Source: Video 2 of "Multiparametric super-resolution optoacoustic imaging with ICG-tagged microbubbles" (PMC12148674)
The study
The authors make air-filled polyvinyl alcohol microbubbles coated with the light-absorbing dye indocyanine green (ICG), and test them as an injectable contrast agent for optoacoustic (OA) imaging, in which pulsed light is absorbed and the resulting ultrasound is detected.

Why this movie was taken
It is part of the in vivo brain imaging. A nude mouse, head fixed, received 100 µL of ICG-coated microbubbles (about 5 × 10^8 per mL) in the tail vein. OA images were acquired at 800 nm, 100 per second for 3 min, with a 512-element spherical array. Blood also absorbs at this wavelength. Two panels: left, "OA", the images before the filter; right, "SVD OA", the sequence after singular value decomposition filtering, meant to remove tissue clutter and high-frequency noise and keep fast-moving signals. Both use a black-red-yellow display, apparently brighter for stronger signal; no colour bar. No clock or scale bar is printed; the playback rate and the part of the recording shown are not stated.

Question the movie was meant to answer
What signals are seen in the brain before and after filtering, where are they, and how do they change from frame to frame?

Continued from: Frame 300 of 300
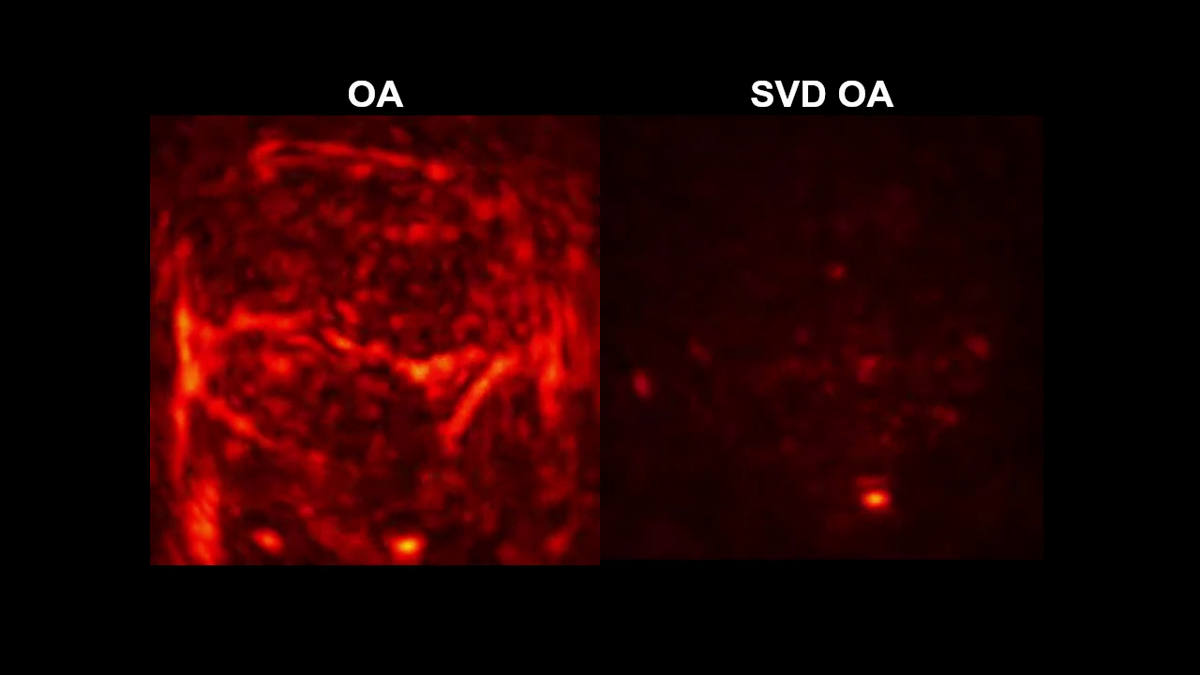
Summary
Red cells fill the head's vessels, and their haemoglobin outlines a transverse band, oblique branches and lateral tracts. Blood also carries sparse, strong absorbers, most likely ICG-coated bubbles or clusters. Times are frame numbers, because the playback rate is unknown.

The absorbers move in ordered steps from early on. One descended the oblique branch at 14-16, a strong one moved inward from the opposite lateral tract at 33-36, and others descended the branch at 69-71 and 73-78. Strong inward passages along the band came at 88-89 and 166-171, the second continuing past mid-band. Others crossed the short transverse segment (113-117, 187-191), with weaker activity between. Passages were most frequent from about 200 to 275: two absorbers followed each other inward along the band (205-209), several descended the branch (212-217), and a strong one entered the thin oblique vessel opposite (252-254).

Two strong absorbers descended the branch together at 268-269, then lay side by side beyond its visible end at 270; at least one continued toward the field edge. More descended at 283-285 and 299-300. The large vessels kept their pattern, and no strong absorber visibly lodged.

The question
The movie answers this well for position and change, less well for identity. Before filtering, haemoglobin signal from persistent vessels dominates, including fixed bright absorbers at the head's edge; only the stronger passing absorbers stand out (frames 35, 169, 268). After filtering, that background largely disappears, leaving compact, intermittent spots on the band, its limbs, the oblique branches, the short transverse segment and places without a resolved vessel. Most step along a vessel for two to six frames, then slow, dim or vanish. Along the oblique branch, 25 frame-to-frame displacements ran away from its lateral end and 4 ran back; randomly reordered frames gave no consistent preference. Many of the movements also appear before filtering, so the filter did not create them.

Identity remains inferred, since no pre-injection or uncoated-bubble control is shown. Weak spots may be noise or pulsation, and slow bubbles may be filtered out. Links between frames can join different particles. Physical speed, depth and vessel names cannot be established.

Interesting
1. Absorbers repeatedly flowed inward from the sides: down the oblique branch, along the band and through the opposite vessels. This fits arteries supplied laterally better than transverse sinuses, which usually drain outward. The study's Video 3 maps similar vessels and gives the band and branch a different oxygenation tint from a long straight vessel crossing them; without a colour bar, an arterial reading is probable rather than shown. Confidence is high for branch direction and moderate for arteries. Registered angiography with a labelled oxygenation scale would test it.

2. Two exceptionally strong absorbers travelled together (268-270). Bubbles may aggregate in blood, or one aggregate may have split. Yet spots in the study's tubing video also vary several-fold in displayed brightness, so great brightness alone does not prove a cluster. Co-travel is convincing; aggregation is a guess. Simultaneous fluorescence or ultrasound imaging, and size-sorted bubbles, would test it.

3. Many absorbers slowed and faded near mid-head (113-117, 261) or past the branch's visible end. Narrower vessels, turns into deeper and dimmer tissue, or brief retention could explain this. In mouse brain, sudden loss of other absorbing particles has been attributed to dim illumination (PMC10275987). Confidence is moderate for hidden vessels and low for retention. Three-dimensional tracking, longer recordings and post-mortem histology could separate these.

